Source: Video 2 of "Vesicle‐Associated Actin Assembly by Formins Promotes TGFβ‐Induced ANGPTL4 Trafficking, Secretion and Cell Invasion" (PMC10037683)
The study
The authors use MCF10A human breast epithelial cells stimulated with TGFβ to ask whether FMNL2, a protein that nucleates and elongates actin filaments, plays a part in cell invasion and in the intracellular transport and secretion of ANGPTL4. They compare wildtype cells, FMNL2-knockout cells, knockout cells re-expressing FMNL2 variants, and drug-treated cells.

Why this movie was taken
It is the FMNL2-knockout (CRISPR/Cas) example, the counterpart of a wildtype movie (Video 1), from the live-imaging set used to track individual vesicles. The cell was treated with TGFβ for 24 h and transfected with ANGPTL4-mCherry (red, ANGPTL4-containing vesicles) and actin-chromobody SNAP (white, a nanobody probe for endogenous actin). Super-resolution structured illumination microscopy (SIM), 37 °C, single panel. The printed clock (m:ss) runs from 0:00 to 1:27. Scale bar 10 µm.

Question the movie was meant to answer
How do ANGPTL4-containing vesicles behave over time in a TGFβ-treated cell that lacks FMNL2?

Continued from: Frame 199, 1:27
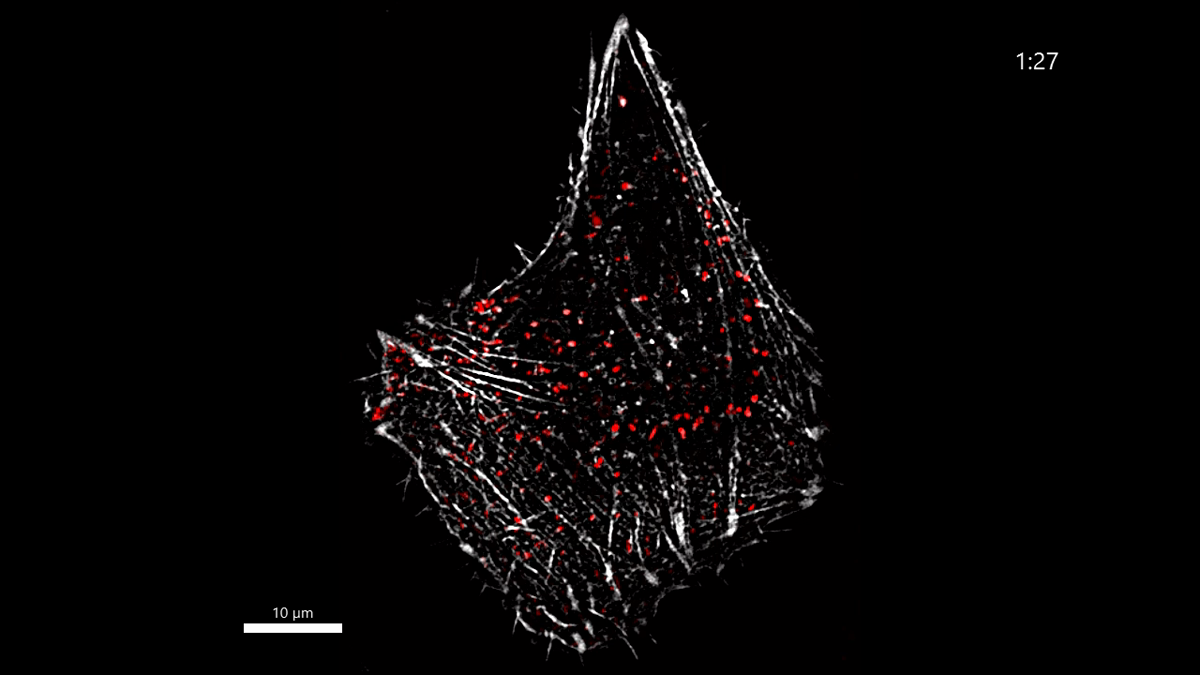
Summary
TGFβ-treated epithelial cells secrete ANGPTL4 in membrane carriers that, in general, use microtubules for long runs and meet cortical actin near the plasma membrane. This cell lacks FMNL2, yet at 0:00 it has stress fibres, a basal meshwork and well over a hundred ANGPTL4 vesicles, some already peripheral. Most vesicles creep rather than travel: over 10 s the typical displacement is about 0.15 µm. Their spread keeps growing slowly without a plateau, so slow, crowded motion fits better than firm caging of all vesicles. A few carriers run 2-3 µm at about 0.7-1 µm/s, through the central region and toward the periphery at 0:05-0:10. Another runs in the narrow process at 0:52-1:03, rests, then reverses from 1:17. These speeds fit microtubule motors, although microtubules are unlabelled. A tubule below the fan forms by 0:26, turns a corner at 0:49-0:52 and then stays hooked. One vesicle moves about 2.4 µm toward the process tip after 1:05. The main bundles persist while small actin assemblies change. After about 1:21 each image repeats several times, so late stillness says nothing about the cell.

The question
In this FMNL2-knockout cell, most ANGPTL4 vesicles move little and a few make brief, intermittent runs that are not always outward. Of 96 vesicles followed for almost the whole movie, 85 ended within 1 µm of where they began; such long tracks favour slow vesicles. The wildtype cell in Video 1, measured the same way, also has mostly slow vesicles, but moves of over 1 µm in 3 s are two to three times as frequent per vesicle (5.6 against 2.1 per 1000 vesicle-seconds). This agrees with the authors' description of impaired trafficking and suggests that fast runs become rarer without being lost. It is one cell of each kind, and cell shape or expression could differ. In other cells, loss of FMNL2 and FMNL3 moderately slows Golgi-to-surface transport and disturbs endosomes and lysosomes (PMC5575334), so the defect could begin before the vesicles seen here. Secretion is not answered: a spot nearest the process tip fades gradually and another below the central region fades after 1:21, but loss of focus could explain both.

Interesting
1. The vesicle that moves toward the process tip carries actin-probe signal, weakly at 0:00 and more strongly from about 0:37, well before it moves. It may gain an actin coat or be a different compartment, such as an endosome. The rise is clear; an actin coat is only moderately likely. Test with a second actin probe, endosome markers, and Arp2/3 or microtubule inhibitors.

2. A central actin punctum lengthens to about 2 µm at 0:49-1:00, splits in two by 1:05 and loses signal after about 1:12, while another clump 8 µm away grows by 1:26. This could be FMNL2-independent, Arp2/3-driven assembly. The shape changes are clear, the mechanism uncertain. Test by imaging Arp2/3 and endosome markers, with CK-666, in volumes that exclude focus changes.

3. Most of the row at the lower edge of the central region shifts less than 1 µm in 80 s, while one vesicle leaves it by about 1.4 µm after 1:00. They may be tethered carriers, or lysosomes, in which mCherry persists (PMC3931630). Low mobility is well supported; identity is a guess. Test with LAMP1 and Rab markers, pulse-released ANGPTL4, and a pH-sensitive tag to detect fusion.

